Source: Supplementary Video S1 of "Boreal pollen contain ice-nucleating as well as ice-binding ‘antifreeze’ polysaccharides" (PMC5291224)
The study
The authors suspend pollen of birch (Betula pendula) and other boreal trees in water, remove the grains by filtration, and test how the molecules left in the water affect the formation and growth of ice.

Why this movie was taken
It is one of the ice-shaping tests. A single ice crystal is filmed in 30 wt% aqueous sucrose containing material from birch pollen batch #B, purified by two cycles of ice affinity purification and then concentrated. No cells or pollen grains are in the sample. About 5 µl is sealed as a thin film between two glass coverslips on a cryostage under an optical microscope; there is no fluorescent marker. The sample was frozen, then warmed until only one or two crystals remained in view, and is now cooled at 0.01 °C per min just below the melting point. One image every 6 s; clock (min:sec) and temperature are printed, usable frames running from 03:54 to 09:00. Scale bar 200 µm. A pure sucrose control was filmed separately and is not shown.

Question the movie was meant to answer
How do the size and outline of an ice crystal change over time as it grows slowly in this solution?

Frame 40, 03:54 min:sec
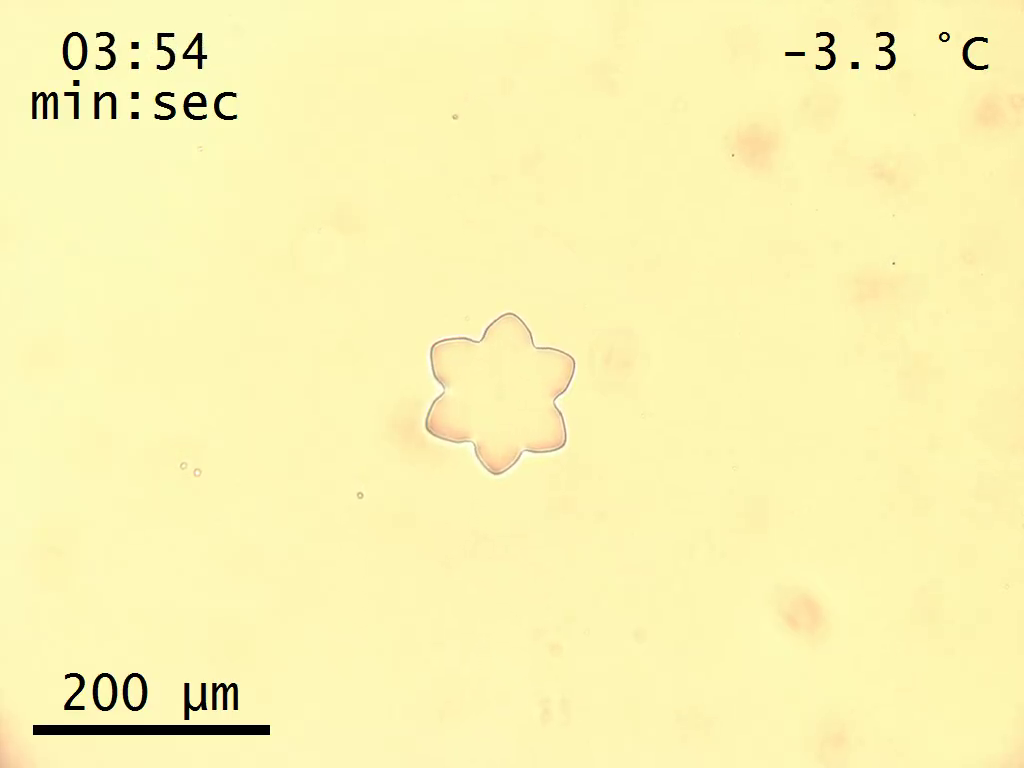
A single ice crystal sits in concentrated sucrose with molecules that birch pollen releases into water, selected because they stay with ice through two rounds of ice affinity purification. Other work points to polysaccharides as the main ice-active material in birch pollen washings, though the binding molecule in this sample cannot be identified from the movie. Ice grows as water molecules join its lattice, while sucrose and latent heat are rejected and must diffuse away. Ice-binding molecules adsorb to particular crystal faces and hinder growth there, so the outline can reveal where they act. Slow cooling just below the melting point tests this, since ice growing this gently in sucrose alone usually stays a rounded disc.

The crystal is already far from a disc: six blunt lobes separated by sharp notches form a flower about 135 µm from tip to tip and roughly 95 µm between opposite notches. The sixfold symmetry suggests that we look down the c-axis, with the lobes probably along the a-axes. Molecules adsorbed at the notches may be holding back the edge there, but diffusion-limited growth can also produce six lobes, so the shape alone does not prove binding. One frame cannot show whether the crystal is advancing.

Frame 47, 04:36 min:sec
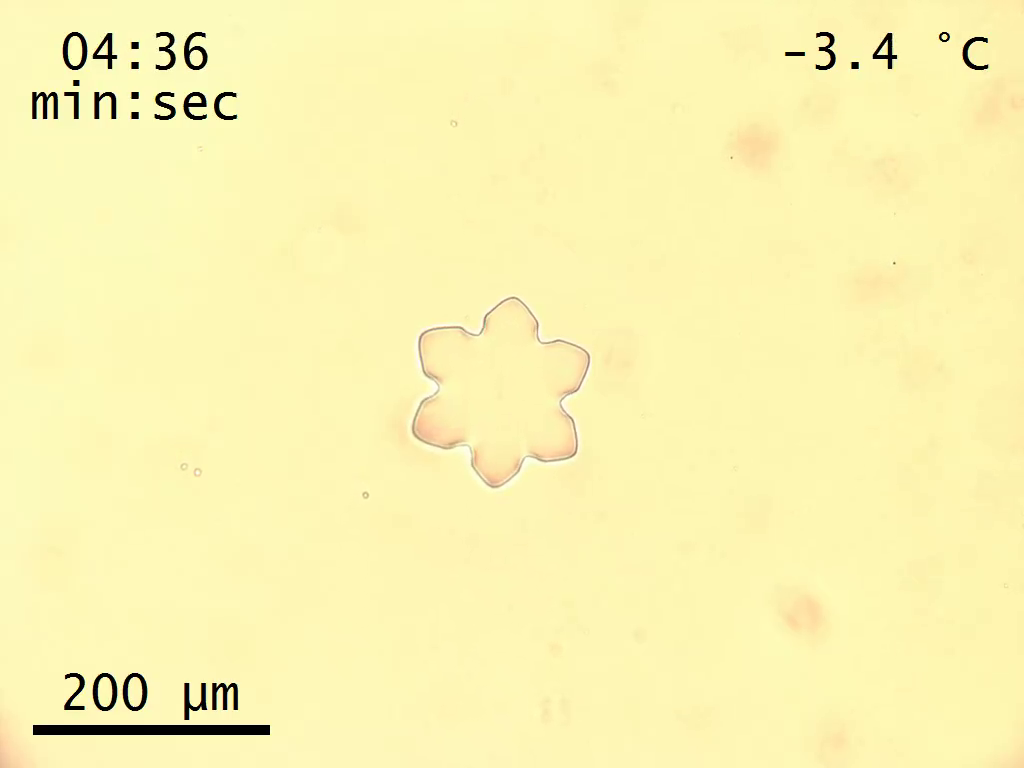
The crystal is growing, and fastest at its six lobe tips. Water joins the ice all round the edge, but each tip advances about 12 µm in 42 s (roughly 0.3 µm/s) and each notch only about 5 µm. The flower therefore widens steadily from about 135 to 160 µm tip to tip, and from about 95 to 105 µm between notches, so its notches deepen. The notch edge is slowed rather than fully stopped.

Probably two effects combine: tips reach into fresher solution, while rejected sucrose lingers in the notches, and adsorbed pollen molecules may hinder the edge there. The lobes also become more angular, with straighter flanks meeting at shoulders. Diffusion alone tends to give smoothly rounded lobes, so this modestly favours binding to particular faces, though weak faceting of ice itself remains possible. The displayed temperature only flickers between −3.3 and −3.4 °C, too coarse to show the programmed cooling of about 0.007 °C.

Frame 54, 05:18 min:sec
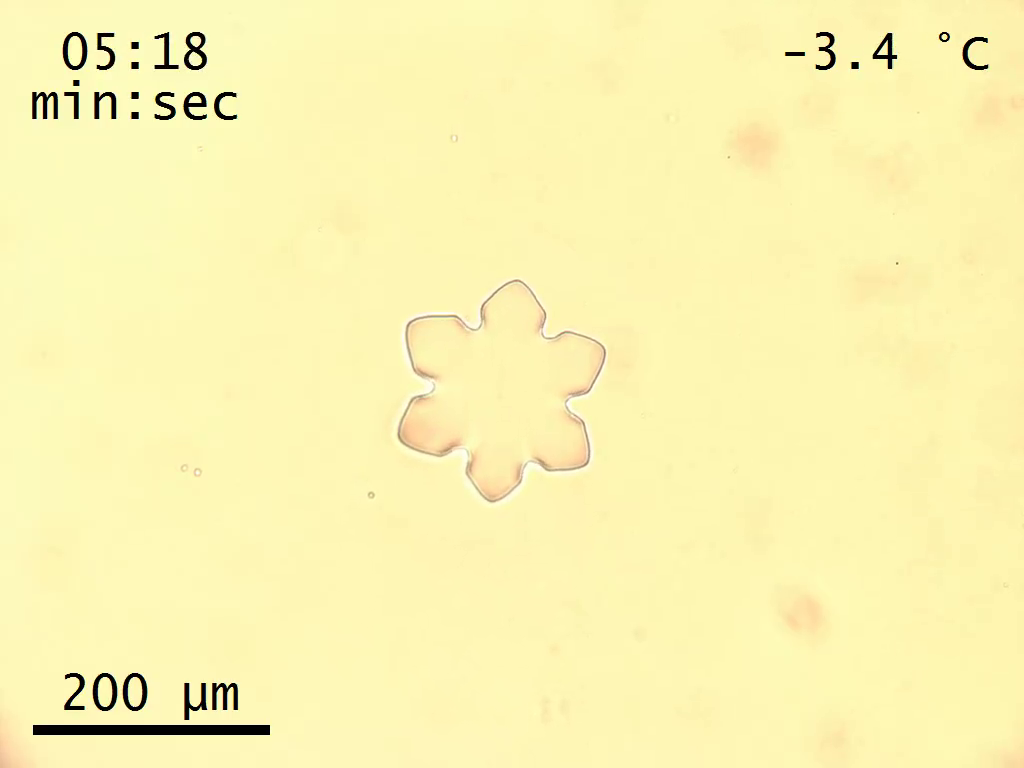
The crystal keeps building each lobe outward while the ice between lobes lags. Water still joins the lattice fastest at the tips, which each advance about 14 µm in 42 s (about 0.33 µm/s, much as before), while the notch floors creep forward about 5 µm. The flower is now about 190 µm tip to tip and about 115 µm between notches, so each notch deepens from about 28 to 37 µm. All six lobes advance alike, so crystal symmetry rather than local flow or temperature sets the pattern.

The lobes also broaden, from about 46 to 54 µm across the shoulders, yet the notches stay open as rounded pockets. Probably rejected sucrose trapped there and adsorbed pollen molecules both slow their closing. The flanks bow gently outward and meet at roughly 85°, sharper than the 120° corners of a hexagonal ice prism, so they are not flat prism faces. Adsorbed molecules that slow growth at certain orientations could shape such an edge, but diffusion-driven branching also sharpens tips, so the flanks do not favour either.

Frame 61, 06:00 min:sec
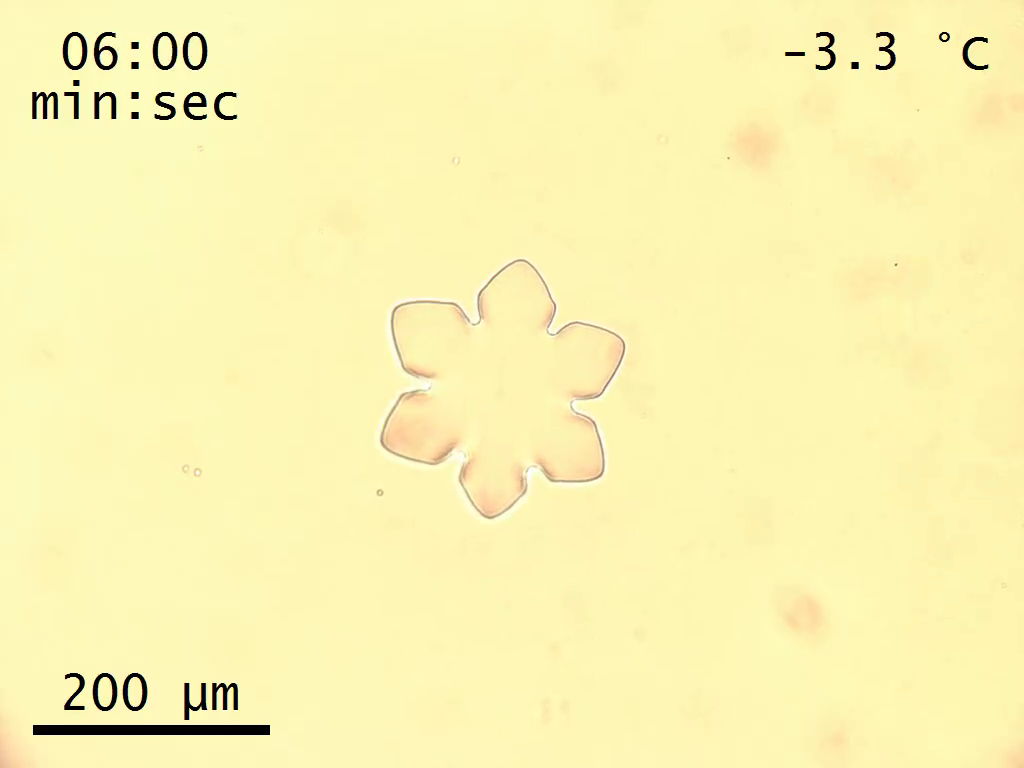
The crystal is extending its six lobes without slowing. Each tip adds about 16 µm of ice in 42 s (about 0.38 µm/s), slightly above the earlier steps, taking the flower to about 220 µm tip to tip. A disc fed by diffusion would be expected to slow as rejected sucrose builds up around it. The tips probably avoid this by moving into fresh solution, while the continued cooling adds a little more drive.

Ice at the notch floors still advances only about 4–5 µm, so the notches deepen to about 47 µm. The lobes broaden to about 64 µm, and neighbouring shoulders draw slightly closer without fusing, as expected if sucrose trapped in the narrowing pockets, adsorbed pollen molecules, or both hinder ice there.

The blunt points and shoulders persist, and the flanks keep the same gentle outward bow as they lengthen, so each lobe enlarges as a petal rather than flattening into facets. The edge is evidently not locked to flat planes; binding may be slowing growth at certain orientations rather than stopping it.

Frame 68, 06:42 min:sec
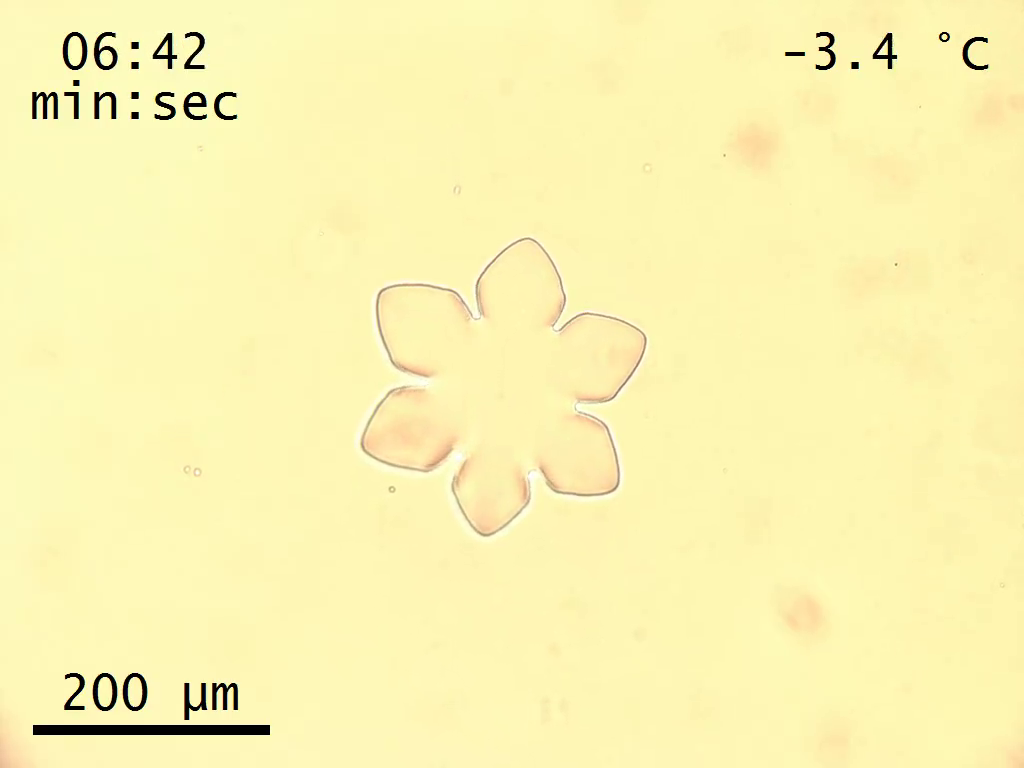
The crystal is channelling almost all its growth into the six lobes. Each tip adds about 18 µm of ice in 42 s (about 0.42 µm/s, up from 0.38), taking the flower to about 255 µm tip to tip. Under constant conditions, a diffusion-fed tip would settle to a fixed speed. The gradual rise since 04:36 therefore probably reflects the slowly deepening undercooling, which the displayed temperature is too coarse to resolve.

Ice at the notch floors creeps only about 3 µm, so the notches reach about 60 µm deep. The lobes have broadened to about 73 µm, narrowing the pockets toward slits. The narrower opening should leave rejected sucrose less room to escape, which could explain the slow floors; adsorbed pollen molecules may add to this.

The lobes keep smooth petal outlines with blunt tips and shoulders, and no side branches appear. This repeatable shape fits orientation-dependent slowing by bound molecules, but ice's own anisotropy during diffusion-limited growth remains an alternative without the sucrose control.

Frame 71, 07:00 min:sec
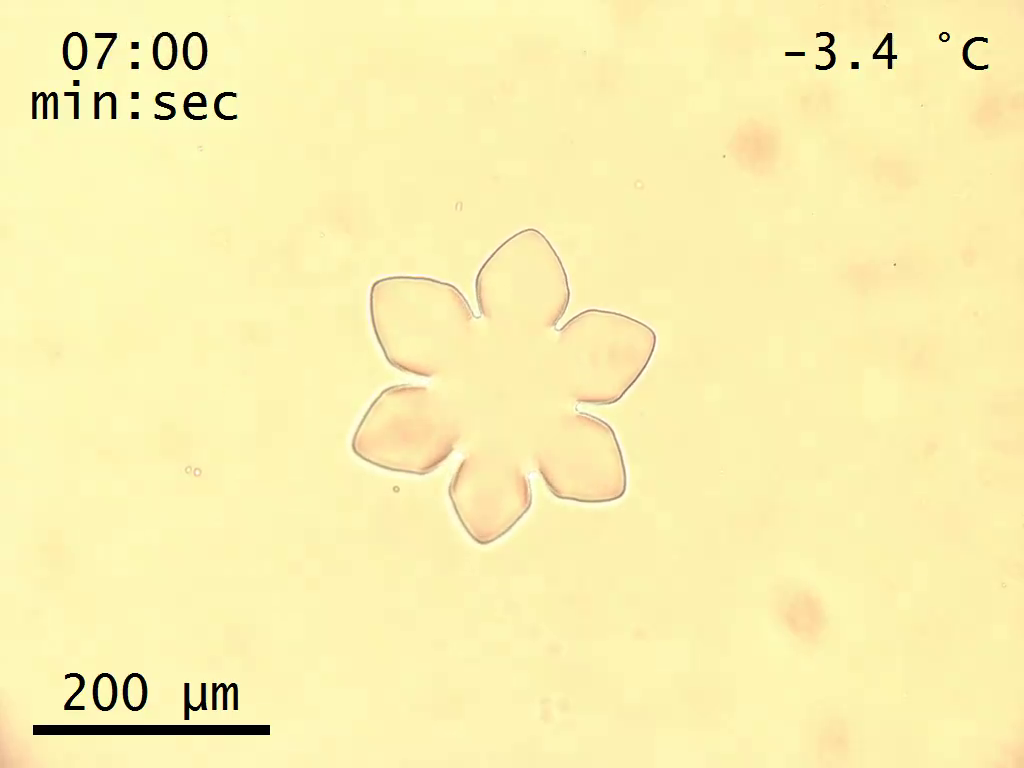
The crystal keeps putting new ice almost entirely onto the outer parts of its lobes, at a nearly unchanged pace. Each tip adds about 8 µm in 18 s (roughly 0.43 µm/s, against 0.42 before), taking the flower to about 272 µm tip to tip. The interval is too short to tell whether tip growth is still accelerating.

The notch floors move by no more than about 1 µm, close to what can be measured, so they are creeping or stalled. The lobe walls lining the inner pockets also barely shift, while the lobes widen by only about 3 µm farther out. Probably rejected sucrose collects in these narrow pockets and lowers the local melting point, leaving little drive for freezing; adsorbed pollen molecules could reinforce this.

Specks beyond one lobe drift toward the crystal at nearly 1 µm/s, suggesting liquid flow, yet opposite lobes advance almost equally. This supports crystal symmetry, rather than flow, as the source of the pattern.

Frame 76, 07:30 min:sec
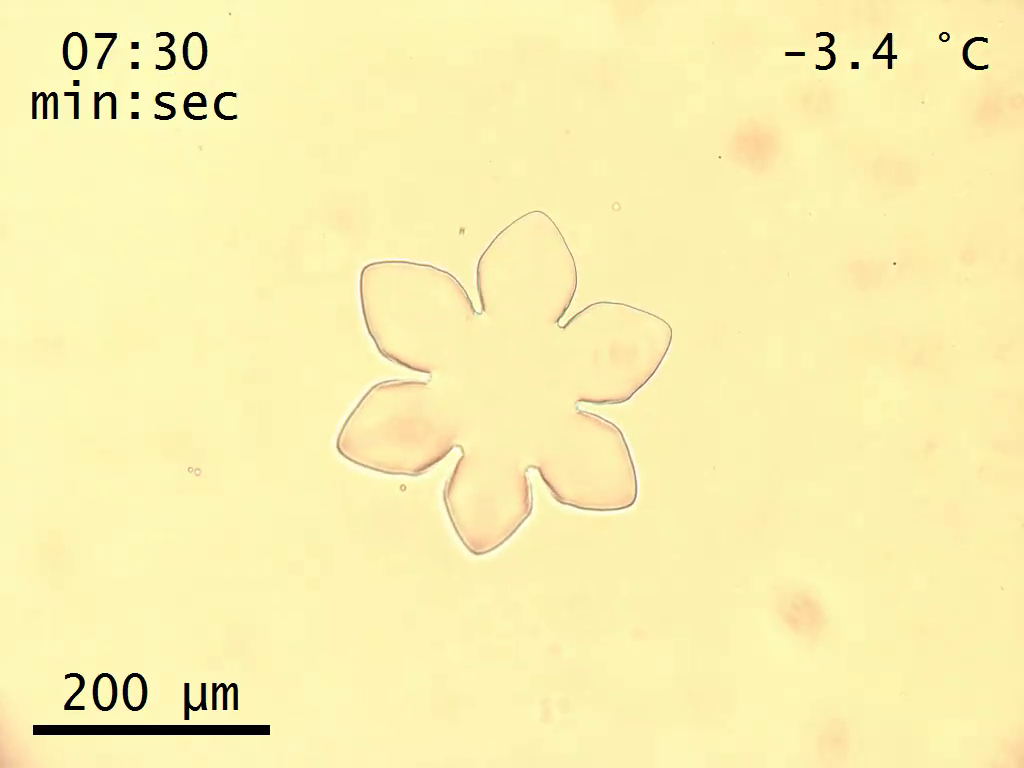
The crystal is now lengthening its lobes while the ice at the notch floors has effectively stopped. Each tip adds about 13 µm in 30 s (about 0.44 µm/s), taking the flower to about 300 µm tip to tip. Tip speed since 06:42 stays, within measurement error, on the slow upward trend followed since 03:54, so there is no sign that the drive for growth has levelled off.

The distance between opposite notches changes by less than about 1 µm. This settles the earlier doubt towards stalled, and the pockets are now about 80 µm deep. Their crisper walls reflect a focus change near 07:18, not new faceting. The lobes widen about 5 µm, mostly near their outer shoulders, as expected if trapped sucrose, bound pollen molecules, or both hold back the inner ice.

Specks on several sides now drift towards the crystal. Freezing expands water and would push liquid outward, so dense, sucrose-rich liquid may be sinking and drawing fresher solution inward, though this is a guess.

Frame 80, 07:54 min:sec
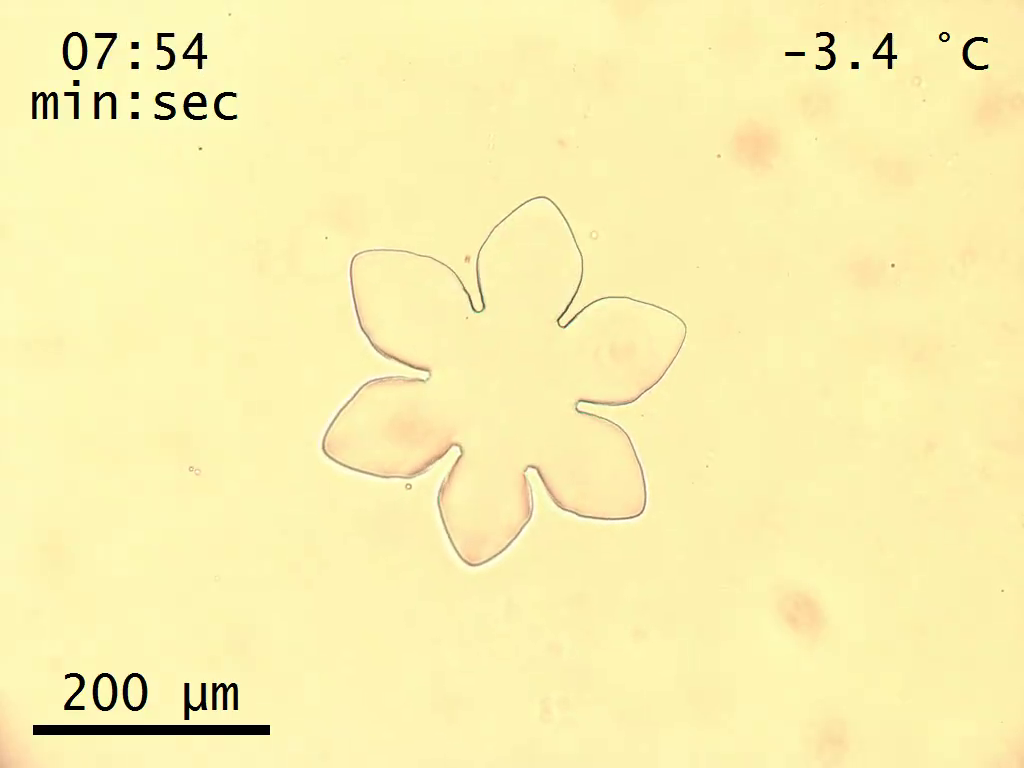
The crystal is again extending its lobes a little faster, while the ice deep between them stays stalled. The tips each add about 10–14 µm of ice in 24 s (mean about 0.5 µm/s, against 0.44), taking the flower to about 325 µm tip to tip. This gain is larger than the measurement error and continues the gradual acceleration seen since 03:54. Probably slowly deepening undercooling provides the extra drive, perhaps helped by flow renewing the liquid at the tips.

The notch floors move by less than about 1 µm, leaving pockets roughly 95 µm deep. The lobes widen by about 6 µm, almost entirely beyond the inner walls, consistent with trapped sucrose, adsorbed pollen molecules, or both holding back inner ice.

Specks on one side move inward at about 1 µm/s, but those elsewhere barely move, so the inflow is uneven and my sinking-liquid guess remains weak. All six lobes nevertheless keep similar, unbranched petal shapes, still pointing to crystal symmetry.

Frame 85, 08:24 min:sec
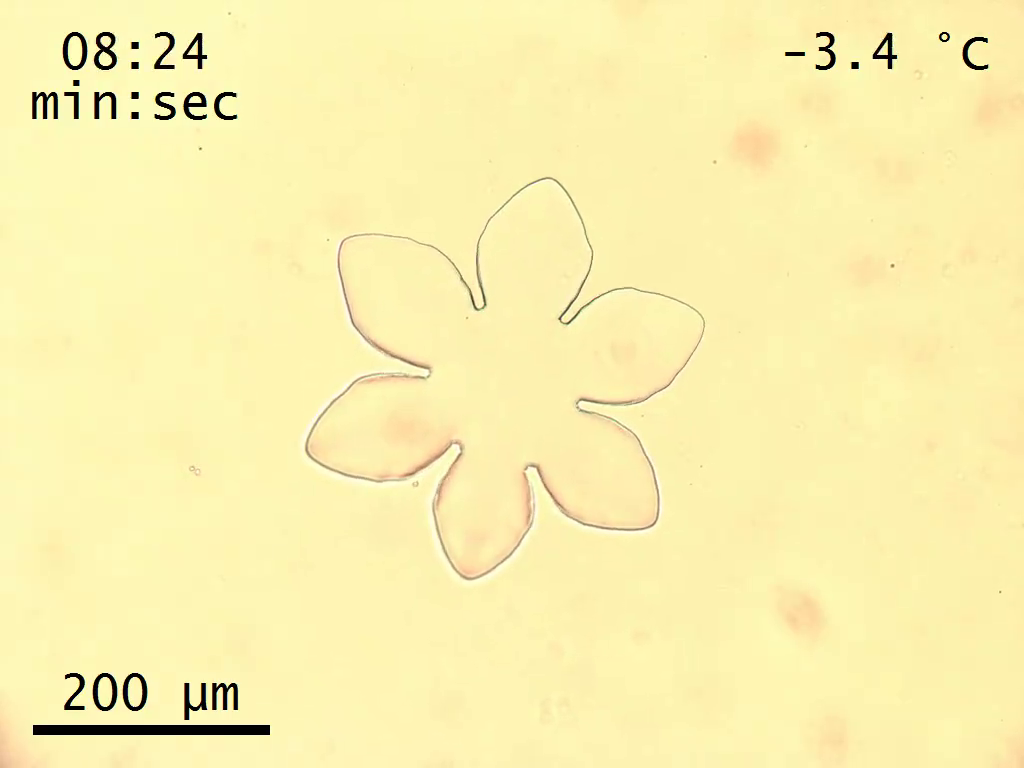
The crystal keeps driving its six lobes outward at the faster pace reached by 07:54. Each tip adds roughly 12–17 µm of ice in 30 s (mean about 0.5 µm/s), taking the flower to about 353 µm tip to tip. Growth has not visibly sped up further, while the notch floors remain essentially stalled in pockets about 110 µm deep.

The useful new clue comes from a ring-shaped particle beside one lobe. It drifts inward at about 1.5 µm/s, crosses the advancing edge without denting it and keeps moving within the lobe's outline. It must therefore lie above or below the ice, so this lobe does not fill the film's full thickness. The crystal is probably platelike, as expected if ice thickens slowly along its c-axis, and sucrose can escape vertically as well as sideways.

The lobes still widen mainly at their shoulders, some now more angular with slight kinks. These could reflect face-selective binding or early diffusion-driven side-branching, but no true branch has formed.

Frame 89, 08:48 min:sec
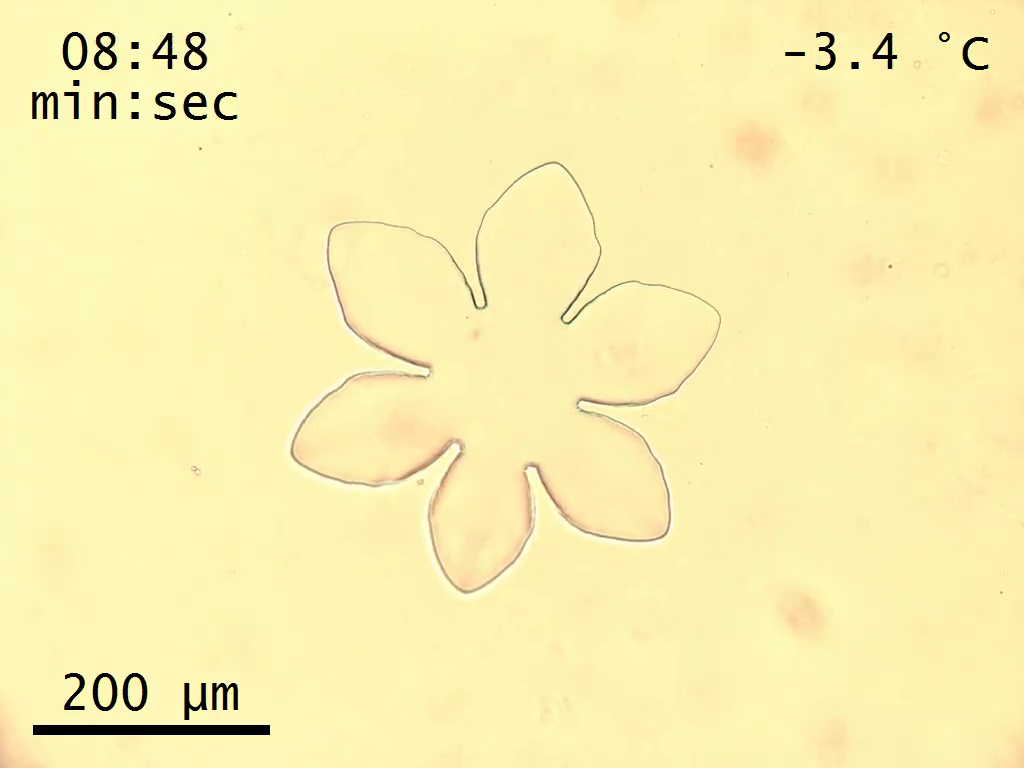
The crystal keeps its growth concentrated in the outer lobes, at a pace equal to or slightly above the last interval. Each tip adds about 11–15 µm of ice in 24 s (mean about 0.55 µm/s), taking the flower to about 378 µm tip to tip. The notch floors do not measurably move, leaving pockets about 120 µm deep.

A faint speck near one notch floor drifts roughly 18 µm in 18 s toward the crystal's centre, inside its outline. It must lie in liquid above or below the ice, so even the old central region probably does not fill the film, strengthening the platelike reading.

Some shoulders now stand out as small bumps beside shallow concavities. One advances about 8 µm while the wall nearer the notch hardly moves. This looks more like early side-branching, where a protrusion reaches fresher solution, than a stable facet, although adsorbed pollen molecules could still influence where bumps form.

